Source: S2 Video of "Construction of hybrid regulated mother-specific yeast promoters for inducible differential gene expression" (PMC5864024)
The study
The authors build hybrid promoters for budding yeast (Saccharomyces cerevisiae), joining upstream regions of the native HO promoter, which is normally active in mother cells and not in new daughters, to a synthetic core promoter repressed by TetR. The inducer anhydrotetracycline (ATc) blocks TetR. They test how the promoters behave in growing populations.

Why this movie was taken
It follows single cells of haploid strain Y02569-GPY020 (BY4741 background), which carries a genome-integrated TXC2 promoter (HO region URS1 only, without URS2) driving a fast-degrading GFP (FD-GFP). S1 Video shows the other strain, with the TXC promoter (URS1 and URS2). Single panel: brightfield/phase contrast in grey merged with GFP in green, which reports promoter output. Cells grow in a microfluidic plate at 30°C in glucose medium, 60x objective, with 200 ng/µl ATc (as written in the paper). Images every 10 min for 10 h; the 61 frames fit 0 to 10 h after induction, though no clock is printed. Scale bar 10 µm.

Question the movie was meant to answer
After inducer is added, which cells of the growing colony become fluorescent, when, how strongly, and how do mother and daughter cells compare?

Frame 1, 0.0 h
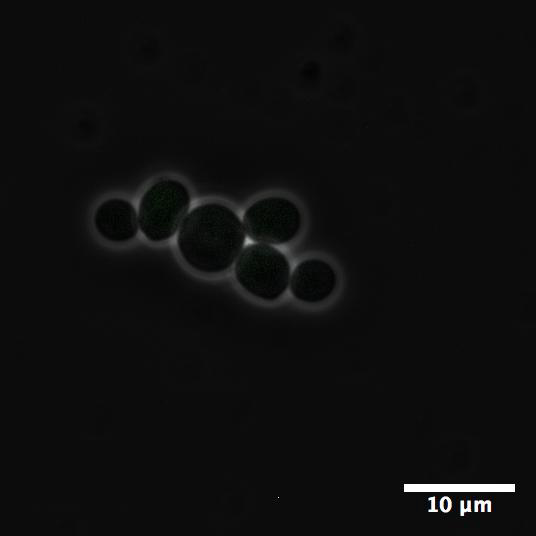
The TXC2 promoter is essentially silent in this founding group of six haploid budding yeast. TetR, bound at the synthetic core promoter, should be holding transcription down, and ATc should release it by pulling TetR off the DNA. Upstream sits HO URS1. At native HO, the activator Swi5 binds URS1 as cells leave mitosis, while Ash1, which accumulates in the daughter nucleus, keeps the gene off there. SBF then fires HO in late G1 through URS2, which TXC2 lacks. The experiment therefore asks whether URS1 alone still imposes mother-specific or pulsed output once TetR is lifted. Because FD-GFP is degraded quickly, its brightness should follow recent promoter activity, with some delay for translation and chromophore maturation.

FD-GFP is barely above background, with a faint trace in the mid-sized cells and less in the small end cells; this could be slight promoter leak or autofluorescence. The cells look intact and rounded. The largest, about 6 µm across, is probably the oldest mother, and the roughly 4 µm cells at each end are probably recent daughters or large buds still attached to their neighbours. Size and contact only suggest this pedigree; later budding will test it.

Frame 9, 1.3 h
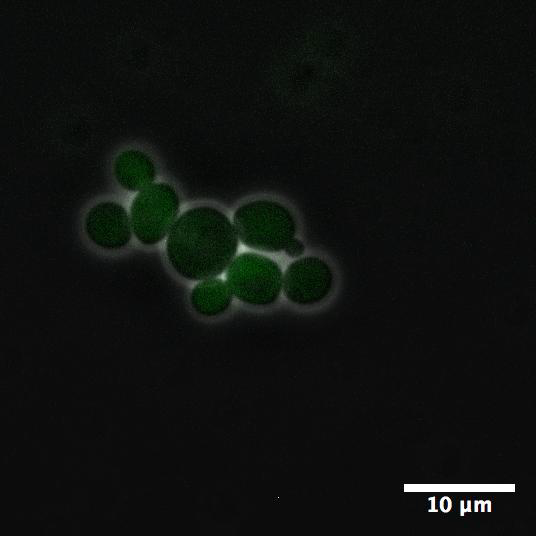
The colony is dividing, and the promoter comes on in two phases. FD-GFP first creeps up faintly in all six founders, as expected if ATc is freeing the core promoter from TetR. Then, between 1.2 and 1.3 h, it jumps in two mother-bud pairs. These mid-sized mothers started buds by about 0.2 h, and the buds are now nearly the size of daughters. The unbudded end cells stay dim, as does the third mid-sized cell, which began a bud only around 1.2 h.

A jump about an hour after bud emergence suggests a link to late division, probably mitotic-exit Swi5 acting through URS1. GFP maturation delay makes the exact phase uncertain. Each bud is about as bright as its mother, but they may still share cytoplasm, so this does not show transcription in the bud.

The end cells are probably separate G1 daughters rather than attached buds, since their neighbours budded anew. The largest cell has not budded, weakening my oldest-mother guess.

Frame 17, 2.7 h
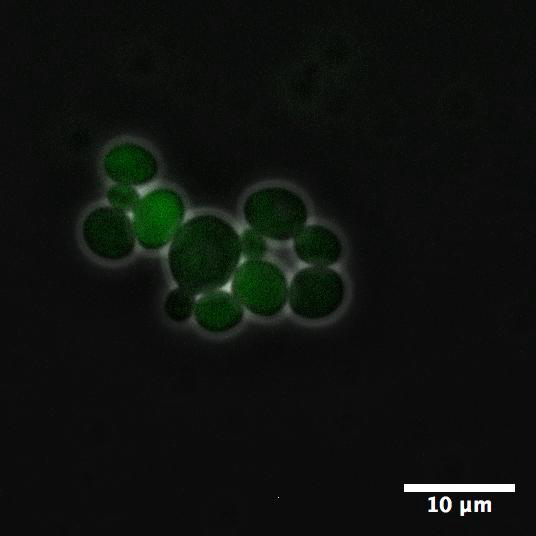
TXC2 output now separates mother from daughter, in one pair clearly. The upper mother keeps accumulating FD-GFP until about 1.8-2.0 h and then holds, while its daughter, equally bright at 1.3 h, lags behind. Their cytoplasms have therefore probably separated, with the mother transcribing more. Ash1 acting on URS1 in the daughter would fit, though the daughter is not off and inherited GFP may supply much of its signal. The lower mother exceeds its daughter only slightly and fades by 2.7 h, so its promoter activity has probably dropped and FD-GFP is being degraded, as in a pulse.

New buds appear beside both bright mothers by 2.5 h, probably theirs, giving a cycle of roughly 2.3 h. The largest founder points outward at 2.0-2.2 h and then buds, so it is viable but still dim. The end cells enlarge without budding, as G1 daughters would. The third mother's bud, about 1.5 h old, is large yet both stay dim, so my one-hour delay is not a fixed rule; they may not yet have exited mitosis.

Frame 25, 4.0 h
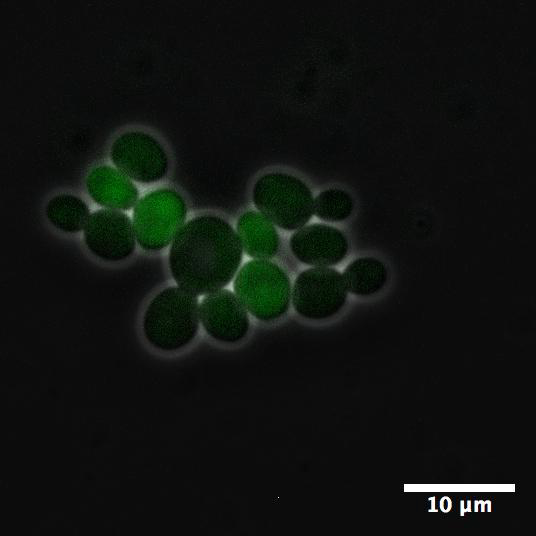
TXC2 fires a second pulse in the same two mothers, so its output recurs with their cell cycles rather than staying on once ATc is present. Both mothers fade until about 3.5 h, as FD-GFP loss outpaces synthesis, then brighten by 3.8 h together with their nearly full-sized buds. That is about 2.5 h after the first jump and again late in the budded phase, as expected if mitotic-exit Swi5 acts through URS1 without URS2. Equal mother and bud brightness may again reflect shared cytoplasm. Their first daughters, not yet budded, dim throughout, so inherited GFP is probably being degraded with little new transcription, which fits Ash1 repression.

Both end cells finally bud around 3.2 h, consistent with a long daughter G1, but stay dim. The third mother also rebuds then, about 2 h after its previous bud. It must therefore have exited mitosis without a strong pulse, contrary to my earlier suggestion of delay: mitotic exit alone is not sufficient. The largest founder, with a big bud, also remains dim.

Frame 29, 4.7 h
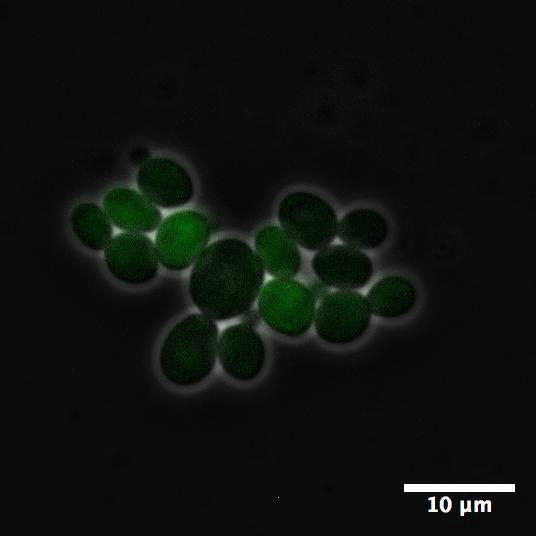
The second pulse splits by lineage as the first did, in both pairs this time, so a mother bias survives without URS2. Between 4.0 and 4.7 h each repeat-firing mother stays bright, fading only slightly, while its second daughter dims steadily. Cytoplasmic sharing has therefore probably ended. The daughters' FD-GFP is being degraded and diluted with little replacement, consistent with Ash1 acting through URS1, though Ash1 itself is not seen.

Faint new buds appear beside both mothers by 4.5-4.7 h, about two hours after their last, so each probably keeps cycling normally. The upper mother's first daughter also buds around 4.5 h, still dim, after a long G1. Another small bud lies beside the lower mother's first daughter, but its parent is unclear.

Both end cells, with buds about 1.5 h old, now brighten modestly along with those buds. Cells that probably began as daughters can thus activate TXC2 late in their own budded cycle. The third mother remains dim. The largest founder's big bud gains only a trace of FD-GFP, highest near 4.2-4.3 h and falling by 4.7 h, so responsiveness still varies between lineages.

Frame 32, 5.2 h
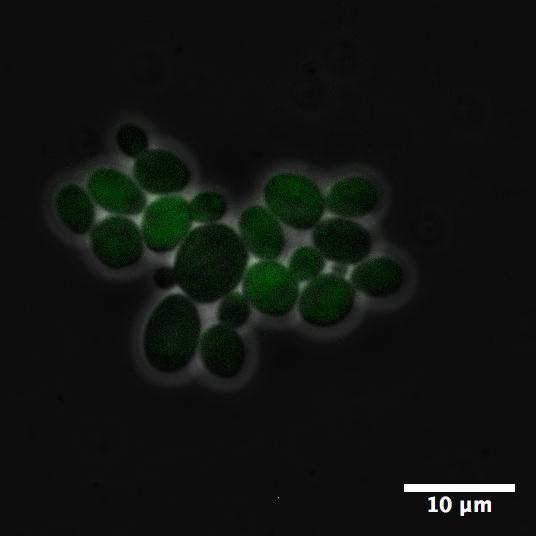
TXC2 now fires in a lineage that had looked unresponsive. The third mother and its large bud brighten together between 4.8 and 5.2 h, nearly two hours after that bud emerged, while its first daughter stays dark. Response timing therefore differs by at least a cycle, and this mother's earlier silence was not a lasting inability. The late-budded phase again fits Swi5 acting through URS1, with URS1 perhaps engaged only in some cycles.

The lower end cell, once probably a daughter, is now brighter than its own bud. This suggests they have separated and that mother bias appears once a former daughter divides.

Both repeat-firing mothers fade slowly while their new buds enlarge and gain FD-GFP, probably through shared cytoplasm. Their second daughters continue to dim. The largest founder apparently rebuds by 5.2 h with no pulse, another probable division without activation. The previously unassigned bud remains as dim as the lower mother's first daughter, its likelier parent.

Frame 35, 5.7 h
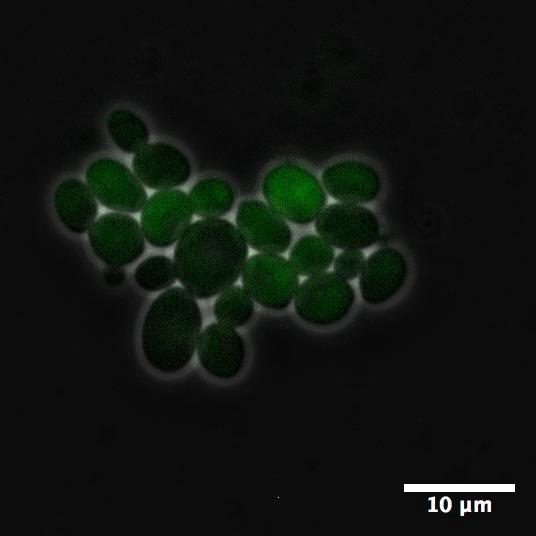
TXC2 output now separates the third mother from her daughter, so the lineage that responded latest shows the same mother bias as the earlier two. Nearly every cell brightens by about half between 5.3 and 5.5 h, which is an imaging step, but her FD-GFP more than doubles from 5.2 to 5.7 h, making her the brightest cell in the colony. Her second daughter rises only about as much as the field. Their cytoplasms have therefore probably separated, with the mother still making reporter. This fits Swi5 acting through URS1 and Ash1 limiting it in the daughter, though neither protein is seen.

Allowing for that step, both repeat-firing mothers keep fading as their buds enlarge, probably because FD-GFP loss outpaces synthesis between pulses.

The largest founder's new bud grows quickly, confirming that she rebudded, yet both stay dark; her silence is not arrested growth. A small bud emerges between the lower end cell and its daughter, probably from the former daughter now cycling as a mother. The upper end cell also rebuds by 5.5 h, after its own modest pulse has faded, so here too the pulse precedes the next bud.

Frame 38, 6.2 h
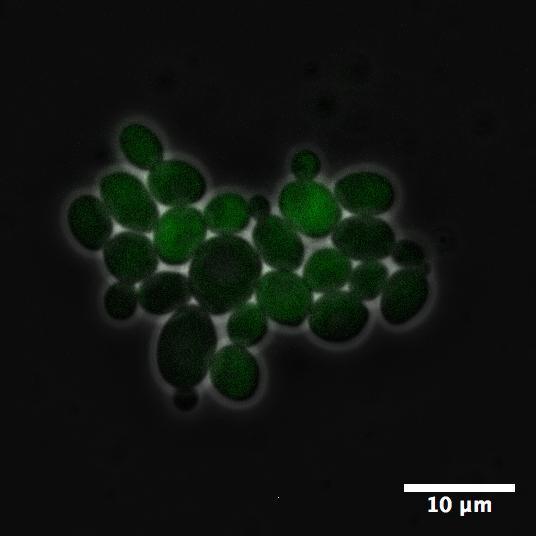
TXC2 now switches on modestly in the first daughters of both repeat-firing mothers, which had stayed dim since separating. Each brightens with its large bud between 5.7 and 6.2 h, about 1.5 h after budding. Their earlier dimness was therefore not fixed by birth as a daughter: the promoter becomes responsive late in their own first budded cycle, as fits Swi5 acting on URS1 once birth-inherited Ash1 has probably gone.

The third mother buds at about 5.8 h and her FD-GFP begins to fade, though she remains brightest. Her pulse thus precedes budding and is not renewed by it, consistent with the missing SBF-responsive URS2. Her second daughter dims, as does the lower end cell.

Small dim buds also enlarge beside the third mother's first daughter and the lower mother's second daughter, their probable parents. The largest founder's probable first daughter buds around 6.0 h; both cells remain dark, so this lineage divides without activating TXC2 strongly.

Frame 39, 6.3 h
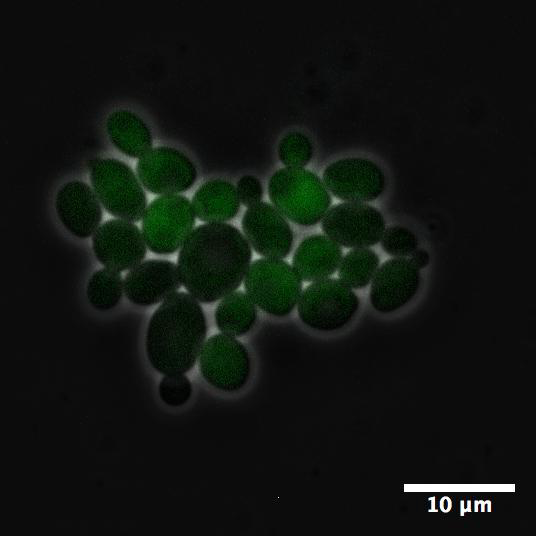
Ten minutes bring mainly growth, but the lower mother's TXC2 output is turning upward again. She and her large attached bud gain about a tenth now, and a fifth to a quarter since 6.0 h, while most cells merely hold their signal. The upper mother has also stopped fading and brightened slightly. Their buds are 1.6-1.8 h old, and the previous pulse began about 2.5 h ago, so a weak third pulse on the same late-budded schedule is likely in both.

The upper mother's first daughter and her bud keep brightening, continuing their own late-budded rise; cytoplasm shared with the bud probably explains why they move together.

The third mother's bud and the bud on the largest founder's first daughter both enlarge visibly, yet the second pair stays dark, so that lineage's silence still cannot be blamed on slow growth. A tiny bud is now clear on what is probably the lower end cell's daughter, and a small point at the outer pole of the upper mother's second daughter may be another just emerging. Neither parent brightens, so budding again does not bring a pulse, as fits a promoter without URS2.

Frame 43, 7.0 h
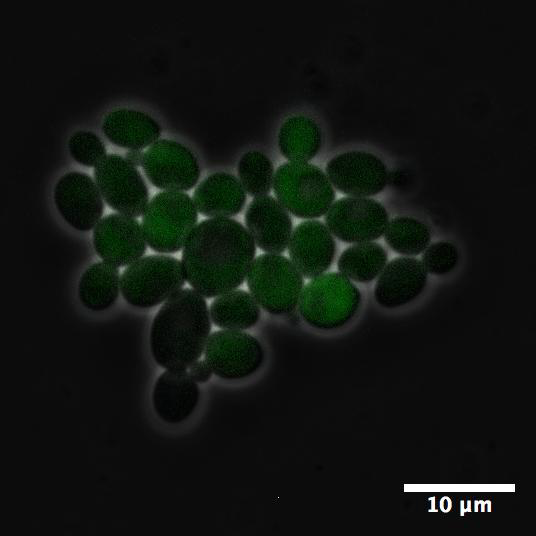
The lower end cell, probably born a daughter, now fires TXC2 strongly as a mother. Its FD-GFP climbs from 6.5 h to make it the colony's brightest cell by 7.0 h, about 1.5 h after its latest bud appeared. That bud stays dim, so the two have probably separated, with the mother still transcribing. This exceeds its earlier modest pulse, so one lineage's response can strengthen between cycles.

Weaker activation starts elsewhere by 6.8-7.0 h. The upper end cell brightens clearly, the third mother's first daughter rises with her bud, and the largest founder and her second bud, now about 2 h old, both gain signal. Other cells fade over the same frames, so this is not a change of the whole field. A faint late-budded response in the largest founder therefore looks real.

The third mother fades while her bud grows and gains FD-GFP. Both repeat-firing mothers decline after their weak third rise, and a tiny bud appears beside the lower one. Their first daughters now outshine their own daughters, repeating the mother bias, and new buds appear beside both. The bud on the upper mother's second daughter is confirmed, and the third mother's second daughter buds while dim.

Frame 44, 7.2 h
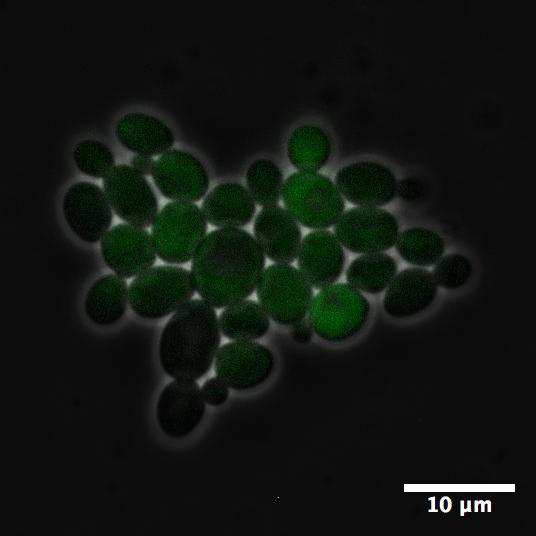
The third mother and her large bud brighten together over these ten minutes, probably the start of her second TXC2 pulse. The bud is about 1.3 h old and still joined at a visible neck, so shared cytoplasm would keep the pair matched. Her vacuole excludes FD-GFP and changes shape, but the gain shows in the cytoplasm and in the bud too.

The largest founder and her second bud also continue upward, so their modest rise is sustained over several frames. Much of her volume is a dark vacuole, which makes the signal in the surrounding cytoplasm easy to miss. Her first daughter stays dark.

The lower end cell remains the brightest, with its FD-GFP near a plateau: synthesis, probably aided by maturation of GFP already made, is still matching degradation. The tiny bud in the crevice between this cell and its dimmer neighbour, probably the lower mother, has enlarged, but its parent is not settled. Other small buds also enlarge while dim, so bud growth is not limiting promoter output.

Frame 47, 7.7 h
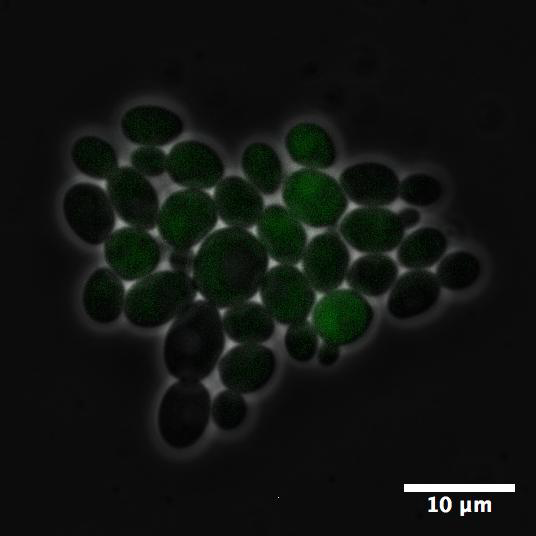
The lower end cell finishes its strong TXC2 pulse and enters a new cycle. A bud appears at its edge by 7.5 h and enlarges by 7.7 h. As in the third mother, the pulse precedes budding and is not renewed by it. Yeast normally grow one bud at a time, so the older crevice bud belongs to the dimmer neighbour, probably the lower mother, who therefore rebudded after only a weak third pulse.

Most cells lose roughly 40% of their signal between 7.2 and 7.7 h, too uniformly to be promoter biology alone, so departures from that trend are the better guide. The lower end cell, the third mother and her bud fall much less, as expected if they are still making reporter. The lower mother's second daughter brightens outright with her large bud, late in her first budded cycle. The largest founder falls only about as much as the field, so her modest pulse at 7.0-7.2 h is neither renewed nor disproved.

Her first daughter and that cell's nearly full-grown bud stay darkest. A tiny bud appears in the crevice beside the upper mother, and other dim buds emerge, so division continues without matching promoter output.

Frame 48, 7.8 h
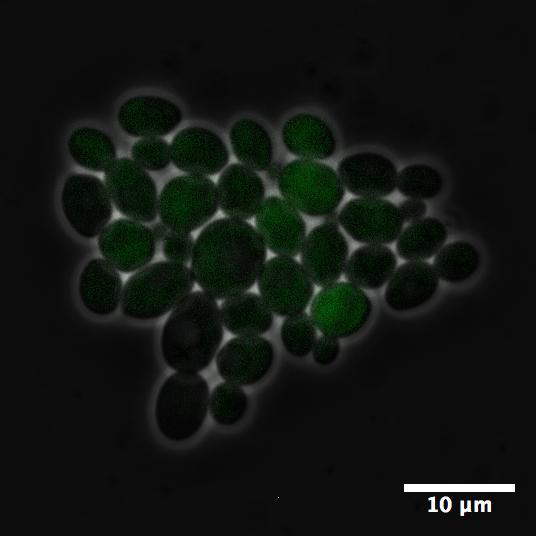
TXC2 switches on in the upper mother's second daughter, until now dim since separating. Over these ten minutes she and her large bud, about 1.5 h old, brighten by more than half, well beyond a slight recovery of the whole field. This is again a daughter firing late in her own first budded cycle.

Two tiny buds are clear in crevices. One lies next to the bright third mother and her recent daughter, the other beside the upper end cell. If they belong to these two mothers, both of which brightened at about 7.0-7.2 h, they repeat the order seen before, with the pulse first and budding later. The crevice bud beside the upper mother has enlarged.

The lower end cell's bud enlarges while she stays the brightest cell, so her FD-GFP is being lost only gradually. Residual mRNA or maturing GFP could be slowing the fall. The interior cell that brightened by 7.7 h, the lower mother's second daughter, also keeps its signal, supporting a real rise rather than flicker. The largest founder's first daughter and that cell's large bud remain darkest.

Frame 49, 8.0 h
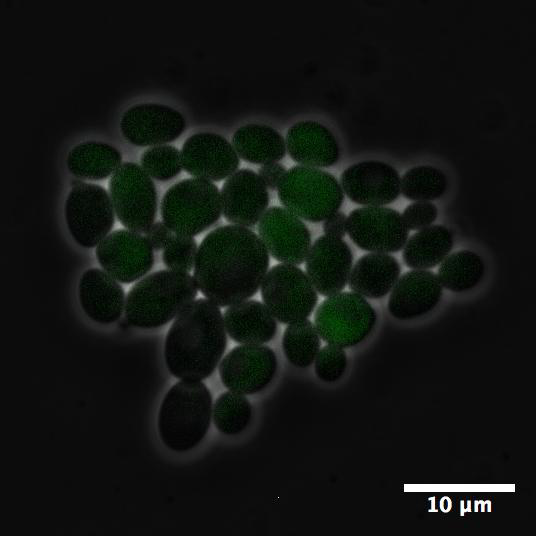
New TXC2 pulses begin while the older ones decay. The upper mother's second daughter keeps brightening. The lower mother's first daughter, next to the dark first daughter of the largest founder, now rises by about half with her large bud. A dim cell at the colony edge, the lower end cell's first daughter, also starts to brighten with its bud. All three are cells born in this colony, now late in a budded cycle, as fits Swi5 acting through URS1 once birth-inherited Ash1 has probably gone.

FD-GFP dips in the lower end cell, the third mother and her recent daughter, and the upper mother, as expected once reporter loss exceeds new synthesis. The lower end cell's bud grows through this decline without renewing the pulse.

The tiny crevice buds enlarge, confirming real budding, and another becomes clear beneath the third mother; all are dim and most parents remain uncertain. Two small points at the colony's outer edge, beside dim cells, may be further buds just emerging. The largest founder's first daughter and her large bud stay darkest.

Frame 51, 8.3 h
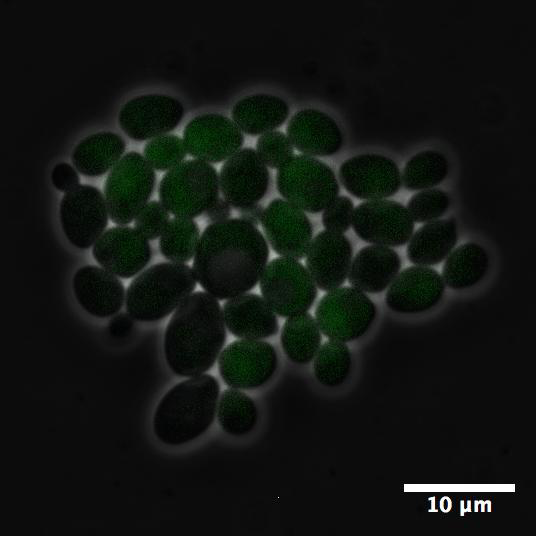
TXC2 fires anew in several mother-bud pairs while earlier pulses decay. The strongest change is in the upper mother's first daughter and her bud, which together nearly double between 8.0 and 8.3 h, her second pulse, about two hours after the first. The colony-edge cell, the lower end cell's first daughter, also climbs, more than its own adjoining bud. The lower mother brightens with her crevice bud, about 1.3 h after it appeared, so her pulses continue roughly once per budding cycle after the weak third one. These rises fit Swi5 acting through URS1 late in the budded phase, with shared cytoplasm spreading FD-GFP.

The lower mother's first daughter, beside the largest founder's first daughter, continues her rise; her bud lags, so they may have separated. The upper mother's second daughter is still brightening while her bud no longer does. The lower end cell and third mother keep fading. The largest founder's first daughter and that cell's full-sized bud pivot apart, suggesting division, yet both stay dark.

Both outer-edge points are now confirmed as dark buds, and two more appear in crevices above the largest founder.

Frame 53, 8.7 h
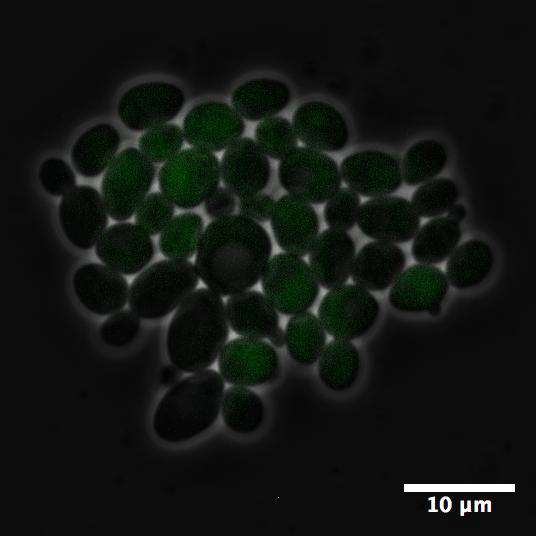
The upper mother, one of the first two cells to fire, switches TXC2 on again and becomes the colony's brightest cell by 8.7 h. Her cytoplasm brightens by about a third, together with the small interior cell that is probably her crevice bud, while most cells lose signal. Her vacuole shrinks, but the gain is also in the surrounding cytoplasm, so vacuole change alone does not explain it. The last strong-pulse onset in this mother was at about 3.7 h, with a weak rise near 6.2 h, so her output recurs about every 2.4 h.

TXC2 again separates into bright mother and dimmer daughter in two recent pairs. The colony-edge cell keeps gaining FD-GFP while its partner fades. The lower mother's first daughter also stays bright while her former bud dims. Both daughters have probably separated, losing inherited reporter with little replacement, as Ash1 at URS1 would predict. The edge mother then starts a bud, a bump at 8.5 h and distinct by 8.7 h, repeating the order of pulse first, budding later.

The lower mother and her bud hold their signal as the lower end cell and third mother fade. A tiny bud appears at the junction of the largest founder's dark first daughter and that cell's own daughter, so that lineage keeps cycling without a pulse.

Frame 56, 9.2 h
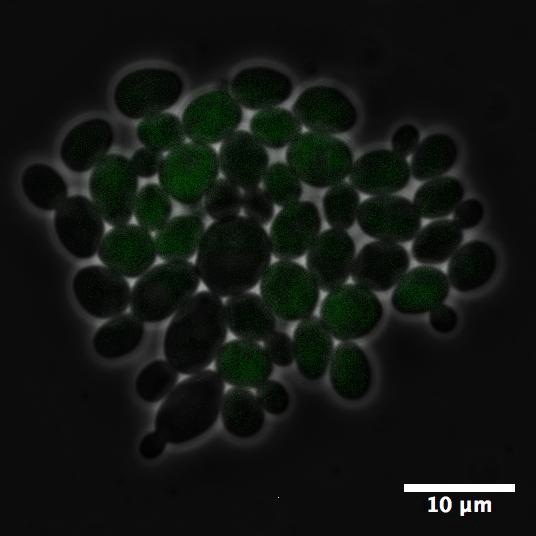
TXC2 fires in further mother-bud pairs while earlier pulses decay, so its activity remains unsynchronised across the colony. The third mother, near the upper edge, brightens by 9.2 h together with the adjoining small cell, probably her bud. This is her third pulse, about two hours after the second, and again fits late-budded Swi5 activity at URS1, with shared cytoplasm. Her dark vacuole becomes less distinct, but the largest founder's vacuole also fades from view without a gain in FD-GFP, so vacuole change alone is unlikely to explain the rise. On the opposite flank, the upper end cell and a small neighbour also brighten, the neighbour probably being her crevice bud.

The colony-edge mother dims slightly while her bud grows quickly, and the lower mother's first daughter also loses signal. In the dark lineage, the daughter of the largest founder's first daughter buds at the outer pole from 8.8 h, while the bud at the junction enlarges, probably on the first daughter herself. Both cells therefore keep cycling without a pulse. Other dim buds emerge elsewhere.

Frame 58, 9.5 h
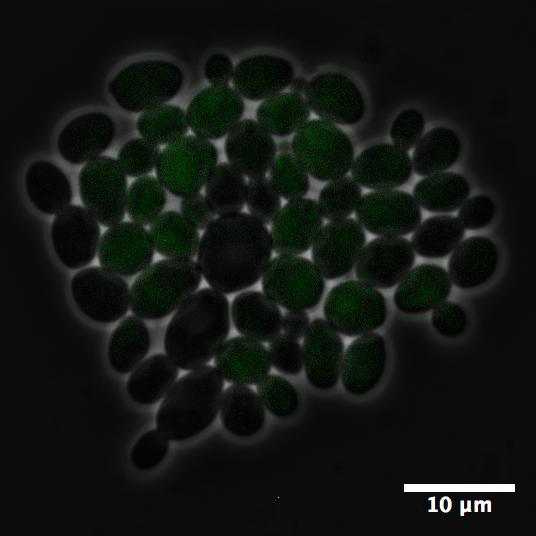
The colony's earlier TXC2 pulses are mostly decaying while budding continues, and one more pair activates. FD-GFP falls slightly in several bright upper cells. The largest founder's second daughter, a flank cell with a previously distinct vacuole, brightens modestly, although her mother and elder sister stay dark. Her elongated smaller neighbour, probably her bud or new daughter, also gains a little signal and pivots, as a pair loosening after division might. Vacuole change could contribute to the larger cell's rise, but less readily to the neighbour's. Darkness is therefore not inherited by every branch of this lineage.

The colony-edge mother's bud and the bud below the lower mother's first daughter enlarge and gain FD-GFP, while their mothers do not brighten. Reporter entering through the open neck explains this more simply than transcription in the bud.

A bud beside a fading upper cell becomes clear at 9.3 h and grows, and another small one appears beneath the upper mother; others emerge in nearby crevices. The outer-pole bud elongates but stays dark like its parent, so that branch still grows without a pulse.

